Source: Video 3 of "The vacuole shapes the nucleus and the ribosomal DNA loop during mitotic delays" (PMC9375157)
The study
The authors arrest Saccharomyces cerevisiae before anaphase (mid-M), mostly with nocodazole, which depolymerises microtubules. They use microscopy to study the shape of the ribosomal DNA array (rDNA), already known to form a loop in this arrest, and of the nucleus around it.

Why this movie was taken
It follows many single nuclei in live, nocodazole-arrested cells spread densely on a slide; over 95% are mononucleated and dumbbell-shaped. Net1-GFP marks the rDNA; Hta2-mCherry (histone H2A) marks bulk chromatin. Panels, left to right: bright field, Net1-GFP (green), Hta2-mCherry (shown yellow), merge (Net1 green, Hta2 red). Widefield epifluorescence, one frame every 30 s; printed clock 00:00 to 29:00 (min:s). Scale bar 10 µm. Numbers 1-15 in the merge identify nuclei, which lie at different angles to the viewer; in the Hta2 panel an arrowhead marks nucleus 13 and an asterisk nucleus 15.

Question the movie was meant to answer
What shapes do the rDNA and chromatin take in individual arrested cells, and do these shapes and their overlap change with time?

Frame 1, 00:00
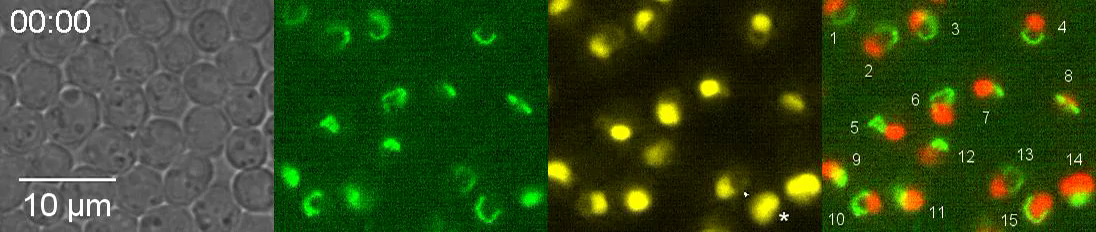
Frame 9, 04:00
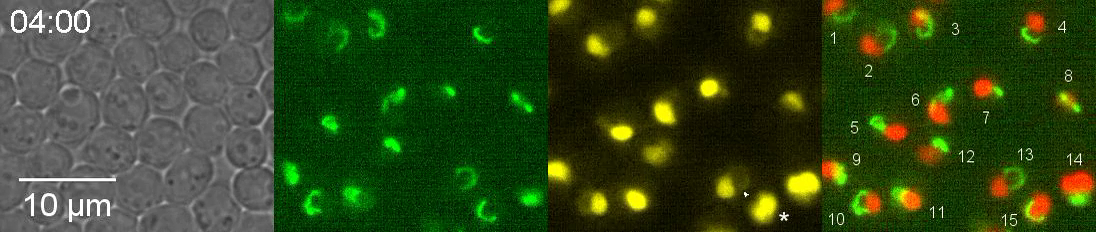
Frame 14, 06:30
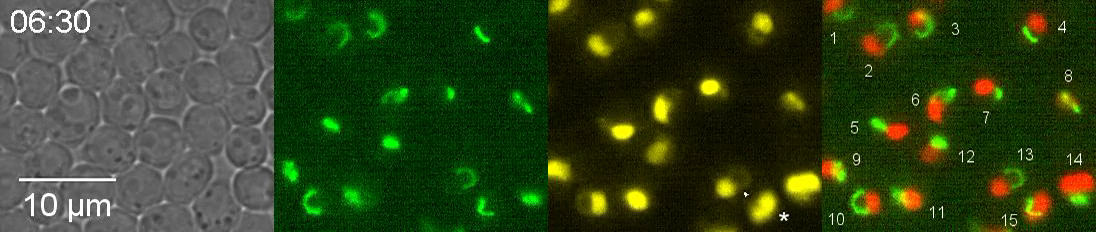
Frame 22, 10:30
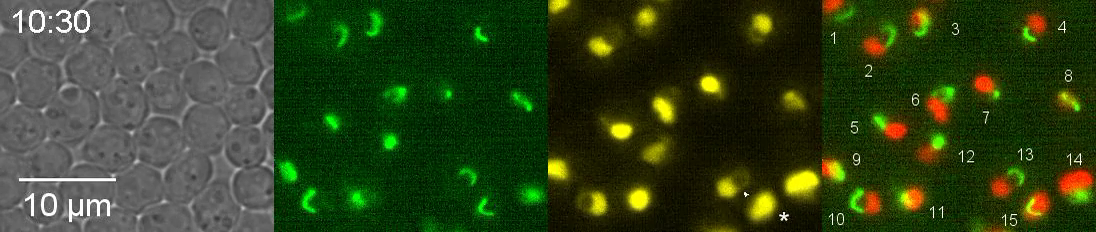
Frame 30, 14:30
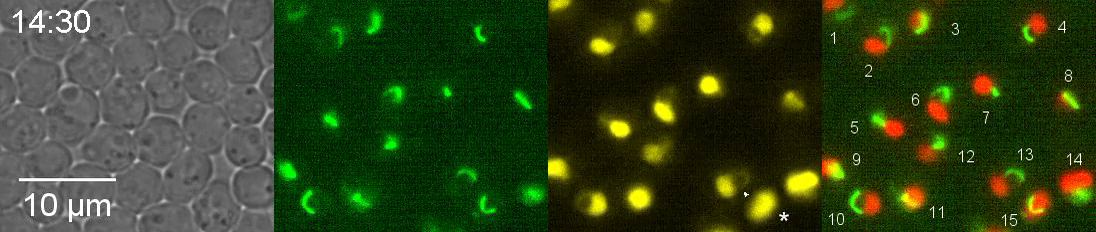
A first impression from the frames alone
The rDNA shortens to about half its projected length during a stable arrest, then plateaus. Seen: wide horseshoes, hooks and arcs become rods, commas or a small C. The notes measure a fall in median traced length from about 2.3 to about 1.1 µm, with total Net1 and chromatin area almost unchanged, and no nucleus segregates. Inference: random tilting should lengthen as many loops as it shortens, so a shared trend points to compaction or loop collapse along the array. The background mentions a loop in this arrest but not its progressive loss on the slide. Known: TORC1 inhibition, starvation and heat compact arrested rDNA, so mounting stress is a candidate cause. It would also mean loop frequencies depend on time since mounting.

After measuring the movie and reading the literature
Ribosomal DNA loops shrink during filming
In yeast held before chromosome separation, the loops of ribosomal genes in one filmed field shrank to about half their apparent length within half an hour, which the authors themselves report and attribute to stress from being filmed.

What cannot be tested comes first: the movie is one plane, with no unexposed field and no 3D length, so the cause and mechanism of the change are not shown here.

In budding yeast blocked before anaphase, the ribosomal DNA stretches into a loop. In this field those loops shrink. Horseshoes become small C shapes, commas or bars. Median traced length over 15 nuclei fell from 2.36 to 1.06 µm, with 14 of 15 falling, and in seven clear loops from 3.54 to 1.14 µm. The largest width of the signal, which needs no tracing, fell to 0.65-0.82 in 7 of 7 loops, while compact nuclei 11, 12 and 14 hardly changed. Nuclei 6 and 11 give longer traces at two of three thresholds. Total Net1 stayed constant and its peak rose. Added blur shortens traces but enlarges the area, whereas the real area shrank. The fall is fastest at about 4-13 min, then slows; a strict plateau is not supported.

Turning contributes: the authors say nucleus 3 turned, and nucleus 4 seems to turn. Yet simulated tilt of a nearly closed loop hardly changes its largest width; four of five open horseshoes shrank to 0.67-0.70. For a half-circle, tilt can do this in 15% of cases, so it is weakened, not excluded.

Other movies agree in part. The single V1 loop shortens from 7.9 to 5.1 µm, with a dim arm making its first frames read low. Five V4 nuclei do not shorten by 9:40, and V2 keeps its U.

The finding is in the source paper. This movie's legend says loops contract almost synchronously from 5-10 min. Methods call the loop photosensitive, and the reply to reviewers attributes contraction to live imaging and stress. Figure 1E-F shows that loops lengthen with arrest time in end-point samples, so the shrinkage is not normal progress of the arrest. S7E shows similar contraction after rapamycin. The nearest other paper opened, PMC7054013, shows heat shortening mitotic loops.

Light dose alone does not fit everything: V4 after 59 frames is unchanged, V3 after 59 is not. But V3 is also shorter at the same minute, so time alone does not fit either; light per frame and crowding are unknown. What is left as new is only numbers per nucleus.

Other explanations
1. Time or conditions under the coverslip (crowding, oxygen, warming) as main cause: about 25%. For: V4 with 59 exposures in 9:40 did not contract. Against: V4 and V3 also differ at equal clock time, and the authors compared exposed and non-exposed fields (in Lab-Tek, not slides). Light per frame and cell density are not given, so neither cause is excluded. 
2. Reorientation only: about 10%. For: legend says nucleus 3 turned to a top view; Fig 1C shows one horseshoe looks like a bar from another angle; nucleus 4 turns. Against: caliper fall in 7 of 7 loops beyond most simulated tilts; 13 and 15 still look like small C shapes. 
3. Defocus, bleaching: under 5%; total Net1 constant, area shrinks. 
4. Escape from arrest: under 3%; 0 of 15 nuclei split.

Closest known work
PMC9375157 (source; opened in passages): same movie, contraction, timing and stress explanation; left over are only per-nucleus numbers. 
PMC7054013 (Shen and Skibbens 2020; opened in passages): nearest separate paper opened; mitotic rDNA loops shorten rapidly and reversibly at 37 °C in nocodazole, and it cites rapamycin, oxidative stress and starvation; differs in stimulus and in fixed populations by DAPI. 
PMC6721496 (review; opened in passages): Net1 signal compacts on a 25 to 37 °C shift in nocodazole. 
PMC5884360 (Matos-Perdomo and Machín 2018): tried, could not be opened; known only through its title and citing papers. 
PMC5990385: search listing only.

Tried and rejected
Skeleton length in V4 nucleus 1 jumps when the arc breaks or joins, so caliper and radius were used. First V1 length and radius were unreliable and V1 was remeasured by circle fit, which still misses a dim arm at the start. V2 automatic radius unusable. Rejected: defocus or bleaching as main cause; a strict plateau; my earlier statement that nucleus 11 fails at every threshold (at 0.5 it is 0.92); onset tracking minutes alone (V3 and V4 differ at the same minute).

